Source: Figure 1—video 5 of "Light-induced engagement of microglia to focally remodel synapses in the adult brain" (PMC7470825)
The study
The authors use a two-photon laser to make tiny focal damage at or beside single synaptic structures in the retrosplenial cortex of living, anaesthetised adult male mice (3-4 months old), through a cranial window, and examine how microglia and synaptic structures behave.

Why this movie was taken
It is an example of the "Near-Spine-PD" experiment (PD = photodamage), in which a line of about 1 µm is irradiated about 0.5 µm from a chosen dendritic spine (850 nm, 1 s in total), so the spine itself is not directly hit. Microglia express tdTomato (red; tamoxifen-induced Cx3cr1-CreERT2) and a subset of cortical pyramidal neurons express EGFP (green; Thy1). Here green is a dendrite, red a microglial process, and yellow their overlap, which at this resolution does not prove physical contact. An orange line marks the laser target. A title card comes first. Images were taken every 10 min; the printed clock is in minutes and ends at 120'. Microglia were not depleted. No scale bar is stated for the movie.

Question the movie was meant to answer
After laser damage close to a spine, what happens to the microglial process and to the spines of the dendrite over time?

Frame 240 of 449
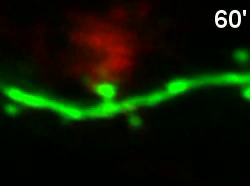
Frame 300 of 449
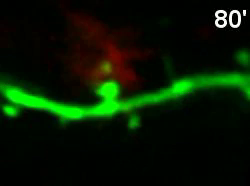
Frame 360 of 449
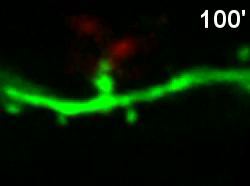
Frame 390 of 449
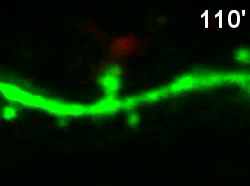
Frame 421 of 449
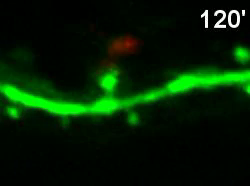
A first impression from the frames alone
A satellite EGFP body grows from the target spine head, seems to separate, rejoins and shrinks to a cap. Frames: faint EGFP wisps at 60 min become a joined lobe at 70 min. At 80-90 min it is a round body with a gap from the head and a hint of a tether. It brightens at 90 min, is bridged to the head by 100 min, sits on it at 110 min and is a faint cap at 120 min. Established: spines can extend head filopodia toward microglia, as reported in slice culture. Inference: this is a bulb-tipped protrusion on a sub-resolution tether, appearing late, while microglia are already declining, rather than at peak contact. A late start would suggest that resolution of the response, not convergence, permits growth. A shed fragment or trogocytosed piece that drifts back, or a focus change, remains possible.

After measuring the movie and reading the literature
Spine-head bud is the paper's own filopodium
After laser damage beside one dendritic spine, a small bright knob appears above the spine head, looks separate at two of seven time points and then merges with it; the authors already show this spine as an example of a spine-head filopodium, and these pictures cannot tell whether the knob was ever detached.

The decisive test, whether the knob is joined to the head by cytoplasm, cannot be run on this projected movie, and my substitute failed its control. Summing the blur of knob and head leaves no excess signal for a tether at 80' or 90'. But the same sum also misses the spine's neck at 30' and the joined knob at 70' and 100', while it does find the long neck at 0' and 10'. Close objects are simply unresolved.

What is seen is one event on one spine, in seven images each repeated about 30 times. Two wisps at 60' become a lobe at 70', then a round body whose peak rises from 124 to 190 between 80' and 90', far above background and the 5% leakage of red into green. It sits about 20 pixels, near 1.6 µm, from the head's centre. In two of seven images a dip to 28-29 counts separates them, dimmer than this spine's neck at 0', 10' or 30' (55-80). By 100' the outlines merge.

Several parts of the first description weaken. Merging may be partly optical: the head's edge moves outward from 28-32 to 33-37 pixels above the shaft, and the 100' bridge is no brighter than overlap predicts. Shrinkage is unproven because display brightness varies and the late measurement includes head. The start is not late: faint green surrounds the head from 20', and red still covers the site at 90'. So the timing does not argue that microglial withdrawal permits growth.

The simplest account is a transient spine-head filopodium with a swollen tip. Another neurite or spine in the projection is the main rival; a shed or nibbled piece is less likely, because the body grows in place through a lobe. Cause was not tested here.

The paper says filopodium too. Its caption names it, figure supplement 2B labels it at 100', and such events follow Near-Spine-PD in 23.61%. It also reports that they are independent of microglia. The passages and figures I read omit the gap; the figure skips 70'-90', and by eye its '60'' panel matches the movie's 50' image.

A head filopodium appears in one of four other dendrite movies, a separating and rejoining body in none. Slice-culture work describes head filopodia of this length toward microglia, and bulb-tipped spinules are known. All that remains new is an undescribed gap of undecided meaning.

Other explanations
(a) Another neurite or neighbouring spine entering the projection, about 12%. For: 5-10 sections at 1 µm step, projected; the dip and the overlap-only bridge fit a separate object. Against: absent at 0', graded lobe aligned with the head. Raw stacks needed.
(b) Shed fragment or piece held by microglia that later lies against the head, about 6%. For: dip inside the red area; bridge at 100' not above optical overlap. Against: brightens in place; in slice culture nibbled material was exclusively presynaptic.
(c) Laser-induced swelling or blebbing, about 4%. For: the head shifts by 10' and dims at 20' (254 to 200). Against: no progressive fragmentation.
(d) Bleed-through or compression, about 1%: leakage gives 3-5 counts against 124-190.

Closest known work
Nearest: PMC7470825 (source, opened), same spine and event, called a head filopodium. Left as new: only an undescribed two-image gap of undecided meaning.
PMC5964317 Weinhard 2018 (opened): head filopodia toward microglia from 39% (13/31) of contacted persistent spines, often followed by head relocation to the tip; developing slice culture and fixed tissue, no laser injury.
PMC9895827 spinule review (opened): bulb-tipped and recurring spinules; mainly cultured neurons and young slices.
PMC3656002 (opened): head protrusions after chemical LTP, 1.30 µm, lifetime over 20 min; culture.
PMC5007295 Miyamoto 2016 (opened): contact-induced filopodia from dendrites in vivo, only at P8-10.

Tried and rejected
Tether as excess over summed tails: none at 80'-90', but the same test also misses the spine's neck at 30' and the joined body at 70' and 100', so its negative does not count. Bleed-through as source: rejected. Reference-spine trough control: unreliable, discarded. Orange-line scale: failed. Late onset: rejected. Searches for detaching spinules and adult in vivo head filopodia: nothing closer.

